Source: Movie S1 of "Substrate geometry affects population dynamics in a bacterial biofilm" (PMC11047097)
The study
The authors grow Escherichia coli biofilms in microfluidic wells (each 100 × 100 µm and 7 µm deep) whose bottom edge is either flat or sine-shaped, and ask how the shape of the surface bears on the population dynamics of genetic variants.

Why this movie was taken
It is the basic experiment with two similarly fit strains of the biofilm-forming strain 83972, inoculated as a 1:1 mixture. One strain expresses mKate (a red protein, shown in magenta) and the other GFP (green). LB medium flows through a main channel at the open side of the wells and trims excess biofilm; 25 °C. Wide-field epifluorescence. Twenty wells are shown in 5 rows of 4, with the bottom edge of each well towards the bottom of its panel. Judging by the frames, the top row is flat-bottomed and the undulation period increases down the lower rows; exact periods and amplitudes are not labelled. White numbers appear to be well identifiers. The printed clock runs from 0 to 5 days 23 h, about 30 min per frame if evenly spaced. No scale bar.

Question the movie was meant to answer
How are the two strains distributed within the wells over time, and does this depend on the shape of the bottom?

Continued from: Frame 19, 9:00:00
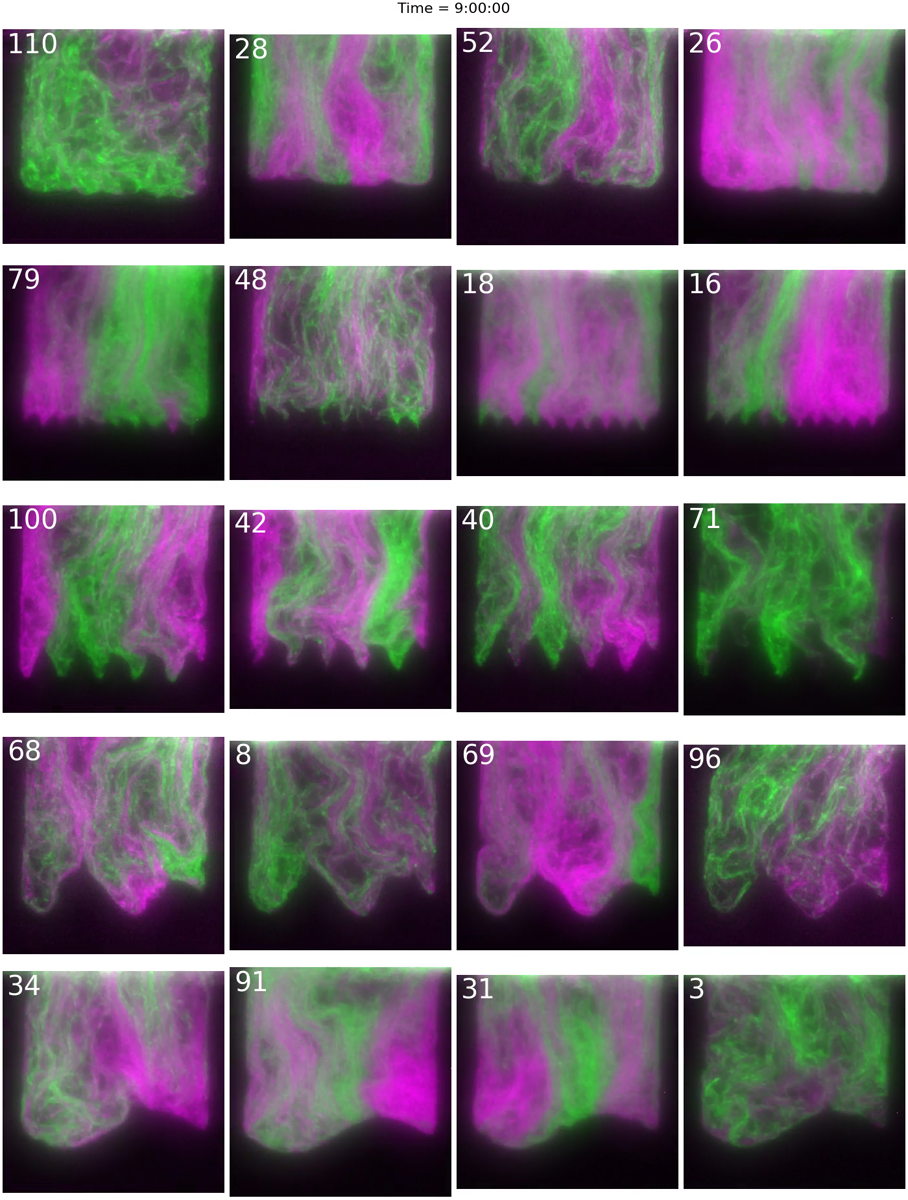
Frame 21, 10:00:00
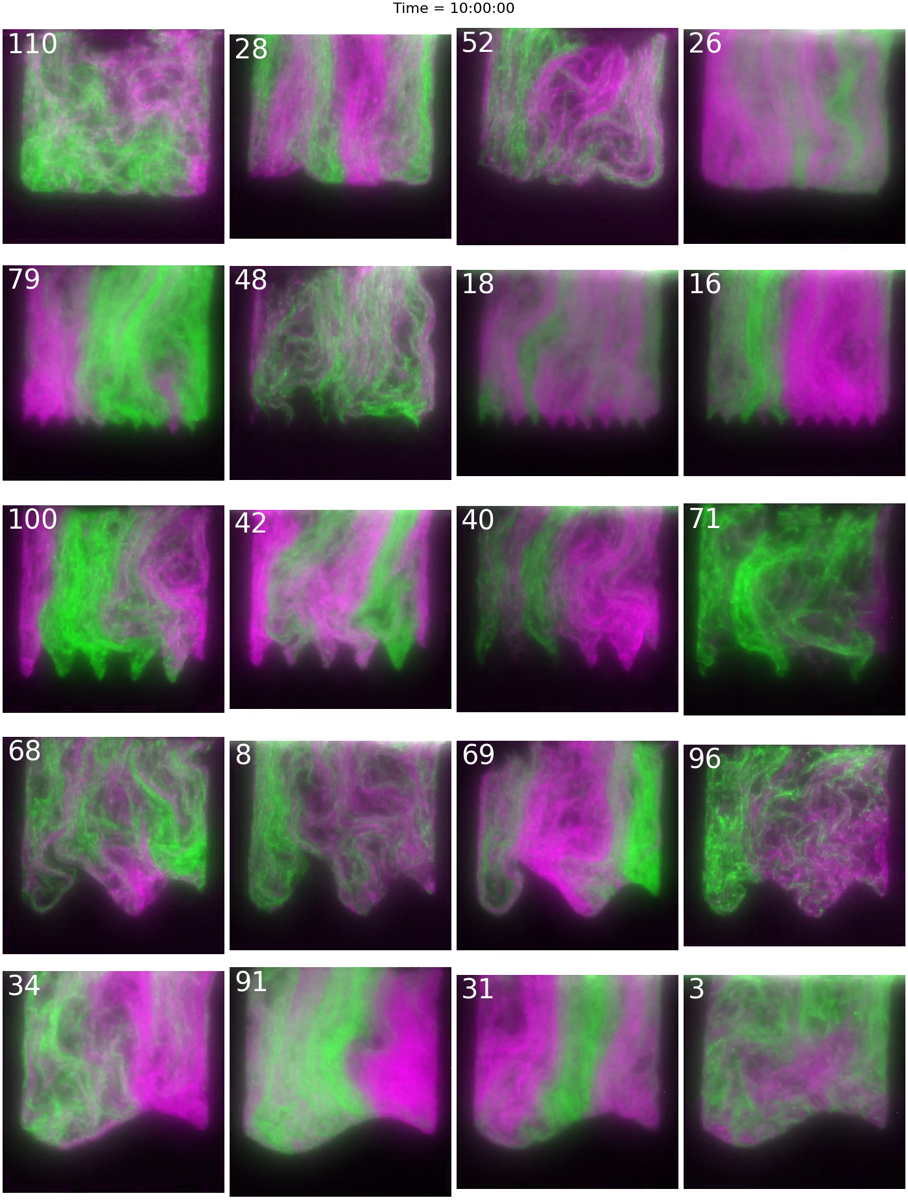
Floor-rooted lineages are straightening into columns in densely packed wells, while looser mats buckle and pull away from their floors. Well 28's mKate bulge has been carried outward and its floor base now feeds a broad column to the mouth, so a few founders there can replace what is expelled. In well 34 mKate likewise forms a column beside the ridge, and well 69's corner GFP column widens.

Retention is uneven. In wells 48 and 71 some pockets thin or empty as chains fold into large loops, and part of well 52's mat lifts off its flat floor. Pockets therefore do not guarantee shelter; buckling of cohesive chains probably drags their occupants out.

Well 96's slanted chains have become a dense tangle. In well 110 GFP chains hold most of the floor and thicken there, while mKate holds one corner and mixed chains still occupy the channel side. Filling alone evidently does not align chains; sustained outflow is probably needed. Well 96's two strains nevertheless keep their separate pockets.

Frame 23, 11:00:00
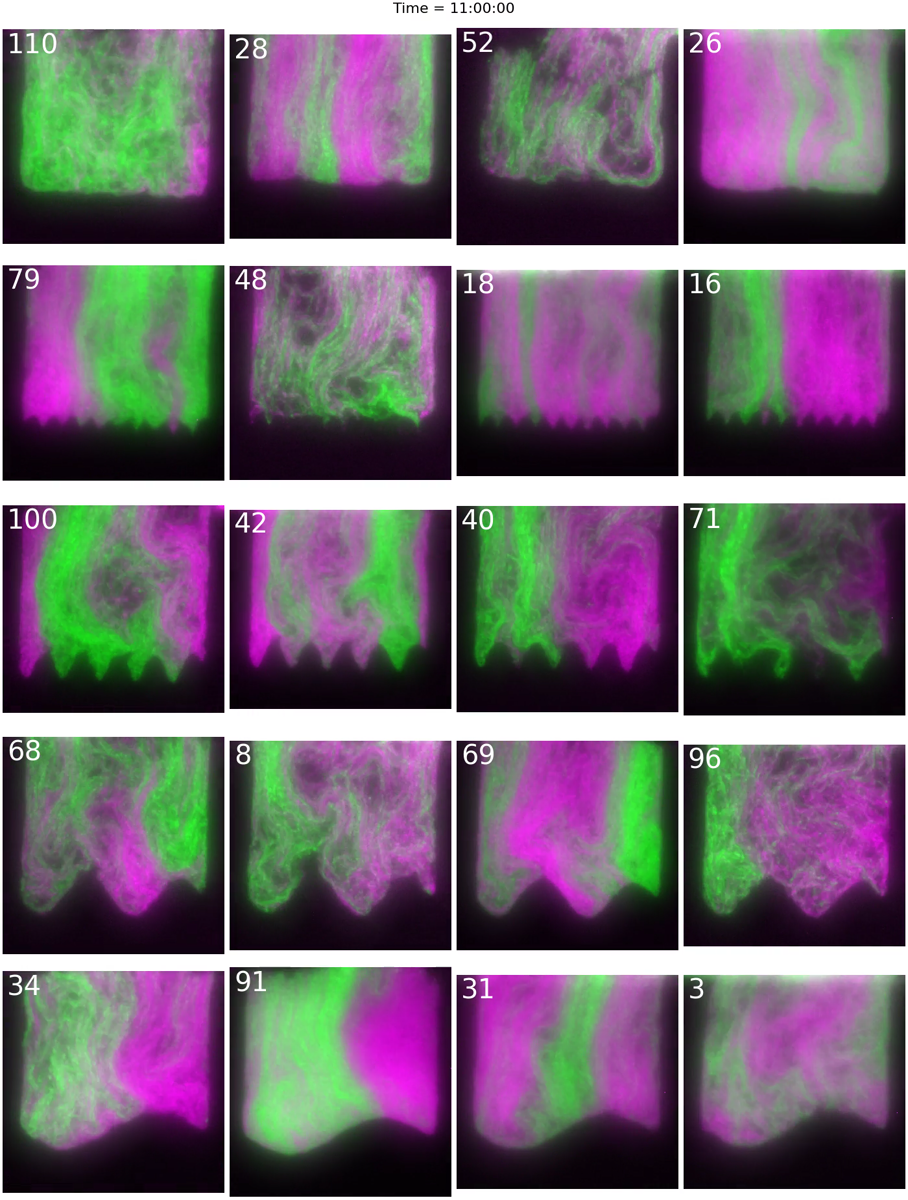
Growth from the floor keeps converting neighbouring founders into neighbouring columns, and the borders between them are now steadier than the tangled interior. In well 79 a small mKate patch in fine floor pockets has stretched into a plume, and in well 42 the GFP pocket feeds a broader column while mKate holds the opposite corner. Well 91's two strains meet along a sharper border, and mKate now fills its side to the mouth. By contrast, well 3's mKate patch is carried outward and mixed chains take its place, as expected for a lineage with little hold on the floor.

Well 110 shows the same succession without columns: GFP chains spreading from the floor now cover most of the well as the mixed chains ahead of them are pushed out, though mKate keeps its corner.

Cohesive mats still fail as units. Well 52 loses its mKate loop within half an hour, well 71 thins to a GFP band along a side wall, and voids open in wells 48 and 8, probably through buckling and drag. Flat and wavy wells are both affected.

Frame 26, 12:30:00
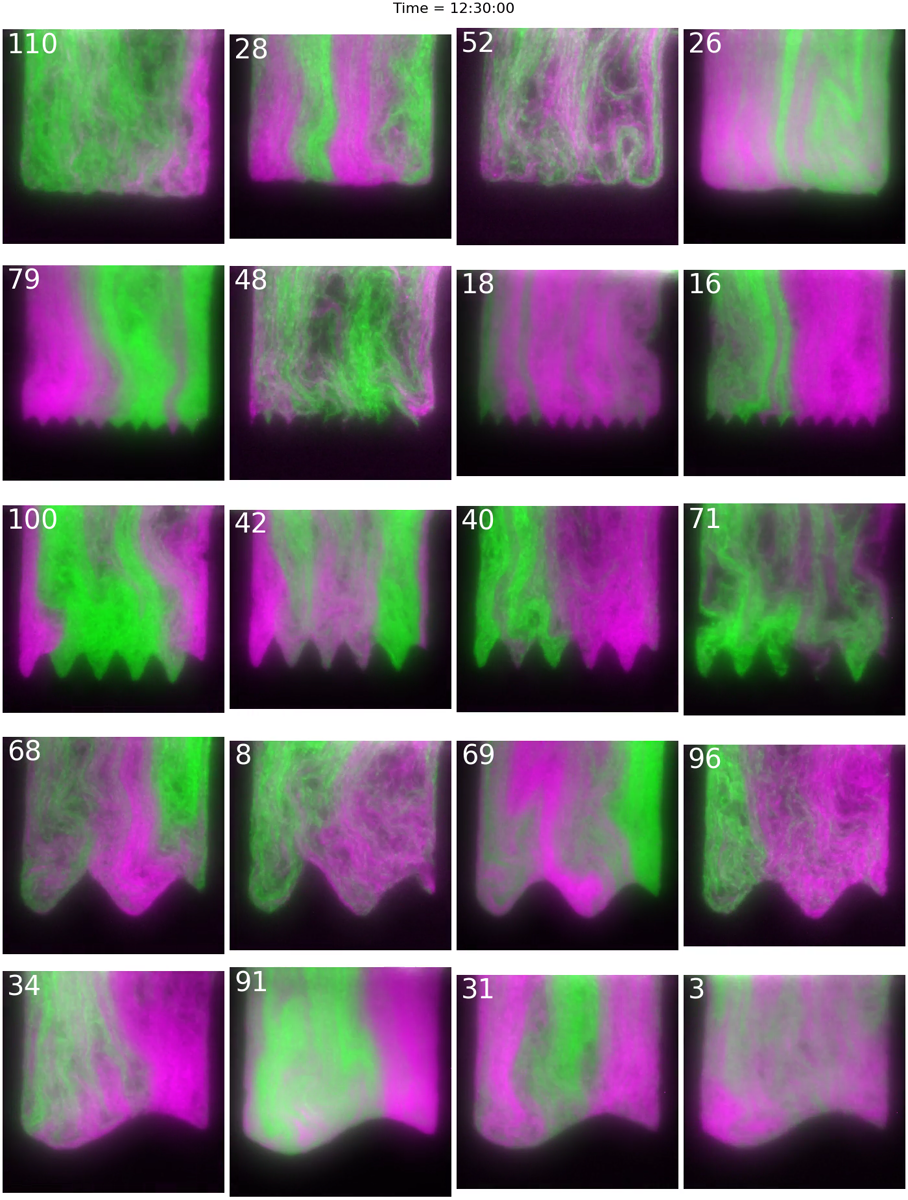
Outflow is now flushing out the folds while floor lineages extend behind them as straighter columns. In well 100 the mixed whorl moves from mid-well to the mouth as GFP chains from the pockets take its place. Well 42's hooked GFP fold straightens into a column, and well 79's mKate bulge leaves a thin streak still rooted at the floor. Buckles therefore look transient, carried away unless growth renews them.

Footing again predicts succession. In well 68 mKate and mixed chains spread beneath the GFP patch, which now lies off the floor and is being carried toward the channel. mKate climbs the side wall from well 110's corner, and in well 3 an mKate-rich patch grows in the deep floor pocket.

Mat damage proves repairable: well 71's pockets thicken with GFP again, well 8's voids close, and well 48's GFP patch grows outward into its voids. Losing a mat therefore need not end a lineage if some chains remain at the floor. Well 96's strain border stays anchored near the ridge between pockets, though flat well 28 also keeps its columns.

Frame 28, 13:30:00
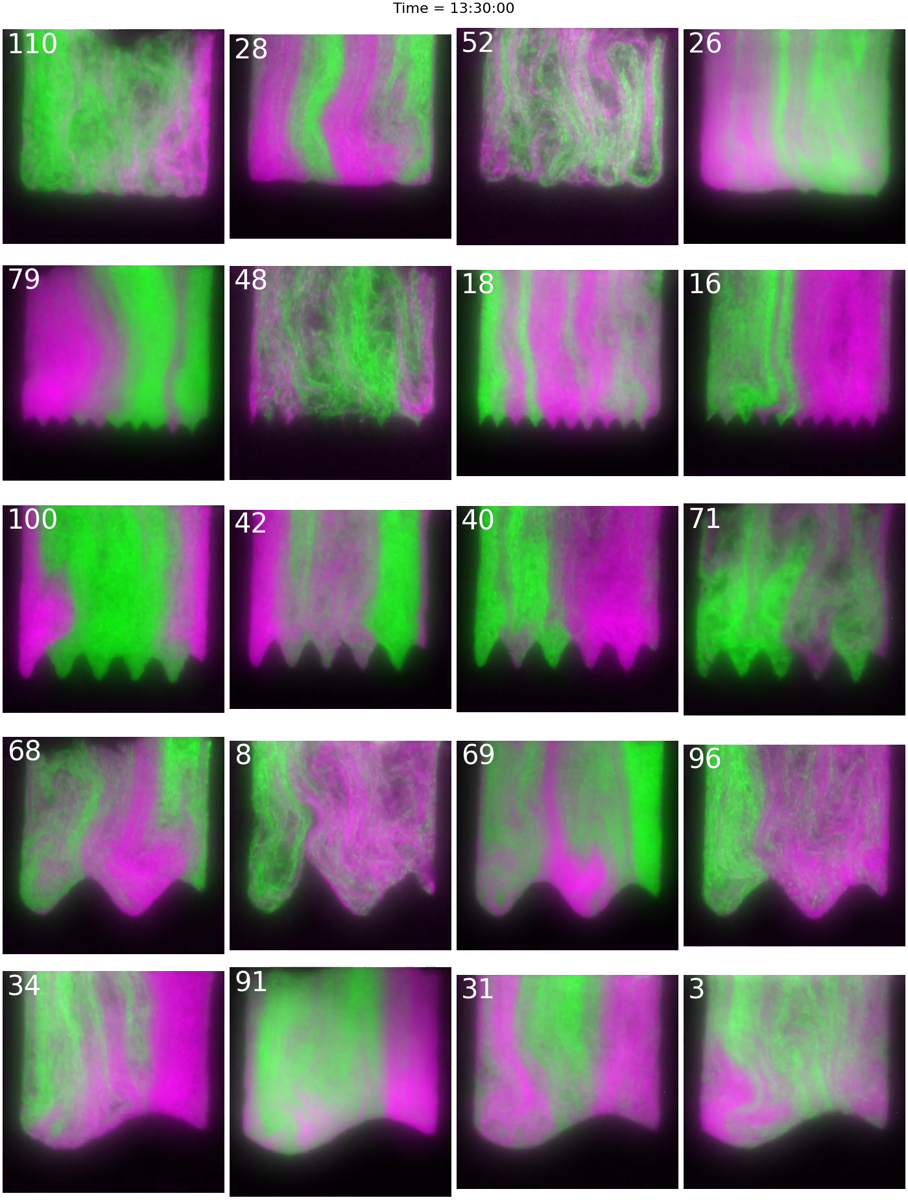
Sustained outflow is now drawing floor lineages into nearly straight, parallel columns, as continued growth at the floor clears older folds. In well 100, GFP chains from the middle pockets fill a block reaching the mouth while mKate keeps the side walls; well 40's GFP loops have straightened, and well 34's mKate column now stands upright beside the ridge. Well 69's broad mKate patch has been flushed from the mouth, leaving a thin streak still fed from its pocket.

Well 71's pocket survivors rebuild a thick GFP mat toward the channel, strengthening the case for repair from the floor. Buckling persists: well 28's GFP column kinks and flat well 52 fills with hairpin folds. Wells 110 and 68 lose mat at the mouth, and a cleft opens between well 8's strains above a ridge, perhaps because separately growing mats bind weakly there.

The GFP columns that now stand out in well 18 were already faintly visible; the change is display scaling, not takeover.

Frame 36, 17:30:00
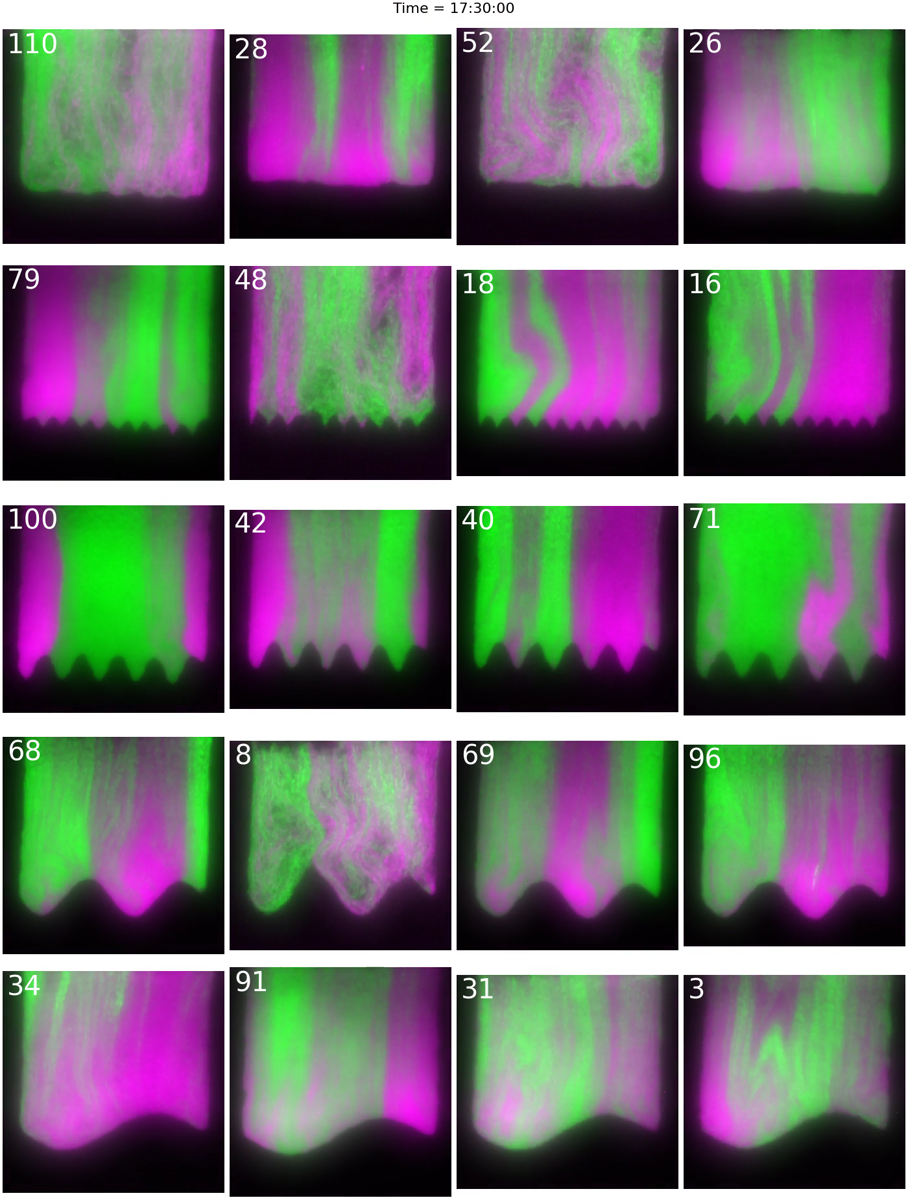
Pocket lineages now feed columns about as wide as their pockets, so in several wells the strain borders register with the floor's ridges. In well 40 the mixed chains of one pocket have grown outward as a stripe between two GFP columns. Well 69's thin mKate streak has broadened to roughly pocket width, and well 96 has combed out with its border above a ridge, supporting sustained outflow as the aligner. A ridge probably blocks sideways spread where outward flow is slowest.

Founders elsewhere still change. mKate spreads across most of well 34, GFP-rich and mixed chains replace well 31's mKate trough patch, and flat well 28's GFP column tapers to a weak foothold as mKate closes beneath it. Broad troughs may shelter less than narrow pockets, though these are single wells.

Buckling continues: well 18's GFP stripe kinks progressively beside an expanding GFP column, suggesting lateral growth pressure. Well 71's mat is now dense, with one pocket's mKate rising into a plume. Well 8's cleft has closed, but new voids open within its pockets.

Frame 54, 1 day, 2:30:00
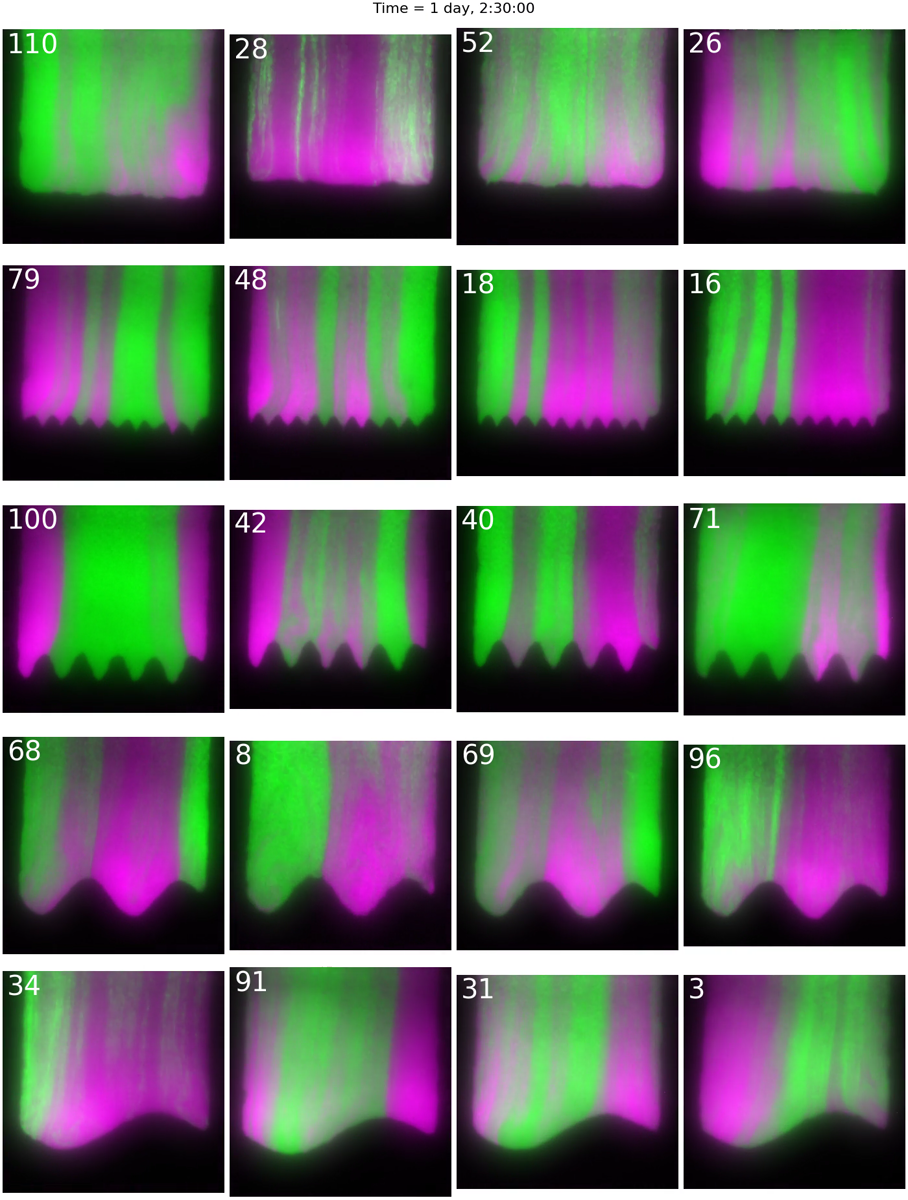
The wells have settled into a shared regime: cells growing at the floor feed straight, dense columns that run to the mouth, and outflow has cleared nearly all the folds. Well 18's kink is gone by about 22:00, and flat well 52's hairpins have combed into stripes. Well 8 takes longest, throwing an S-shaped fold before packing into a GFP column and an mKate-rich column that meet at a ridge. Loose well 48 also sorts into pocket-fed stripes, so delayed packing postponed sorting without preventing it.

With flow aligned, change now seems to depend on turnover among floor founders. Wells 100, 40 and 79 keep their main borders for nine hours, although mixed strips inside them sort: well 79's splits into narrow GFP- and mKate-rich stripes and well 100's turns GFP. In flat well 28 GFP frays into thin streaks, and well 26's columns rearrange. Pockets still do not guarantee tenure: mKate-rich chains rising from well 68's GFP-dominated pocket narrow the GFP column, and well 71's mKate plume, which reaches the mouth by about 19:30, then shrinks to its pocket tips beneath a mixed column. Rivals sharing a pocket probably still compete.

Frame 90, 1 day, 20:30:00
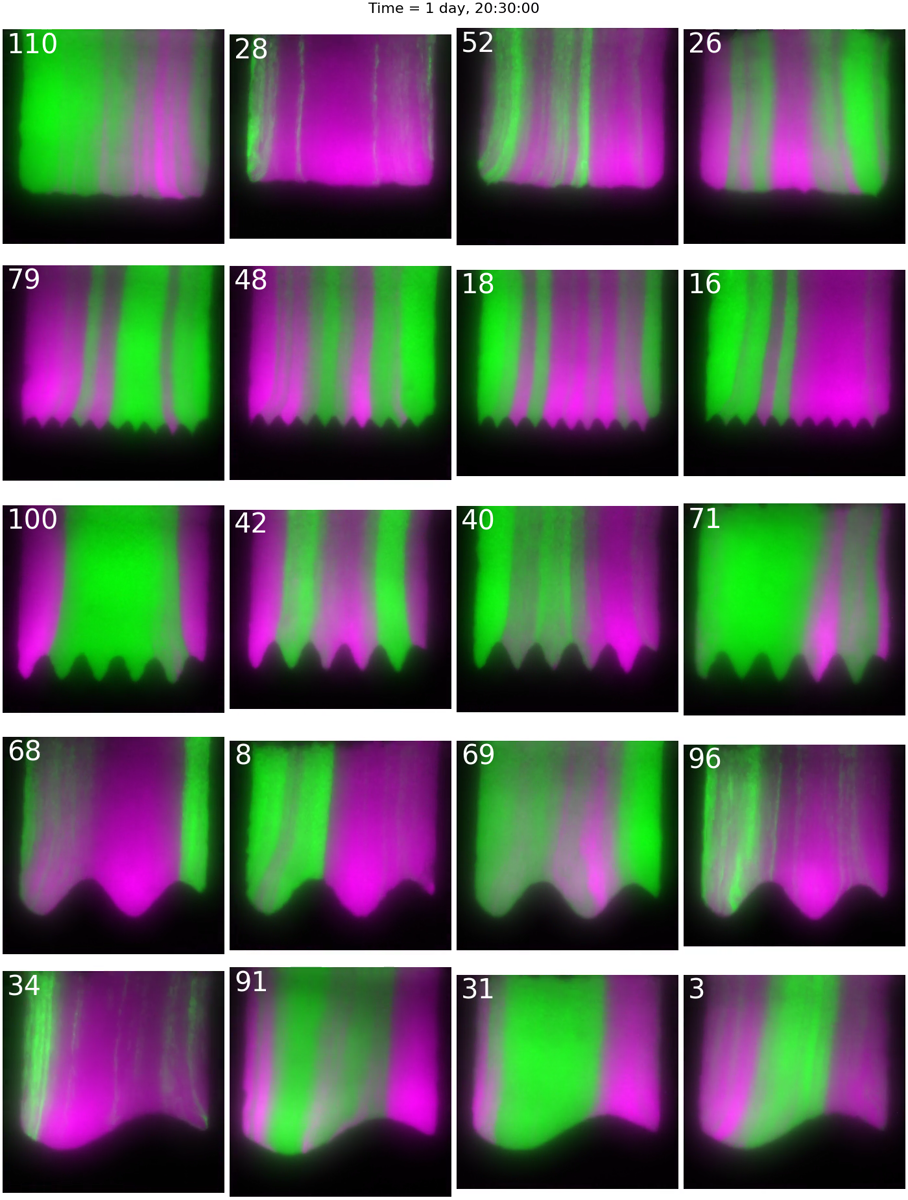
Floor founders are slowly being replaced within the columns, so mixed regions coarsen into fewer, purer ones even though the flow pattern stays the same. Well 31's GFP chains take over the mixed trough by about 1 day 11:30 and then hold it, well 42's mixed centre resolves into GFP and mKate columns, and well 16's outer GFP stripes merge. With no strong fitness difference, this is probably drift among neighbouring founders, and either marker can win: mKate spreads in wells 28, 34 and 68 and takes the corner beyond well 3's ridge, the largest change of all, while GFP gains in wells 31 and 71.

Ridge borders in wells 8 and 79 barely move, whereas flat wells 52 and 110 rearrange and 110's mKate loses its corner. Within well 69's pocket, mixed chains squeeze mKate toward one flank, supporting competition inside shelters. Well 40's GFP pocket has also become mixed, so its apparent fixation was only temporary. Narrow pockets therefore seem to slow exchange between neighbours more than they prevent turnover within.

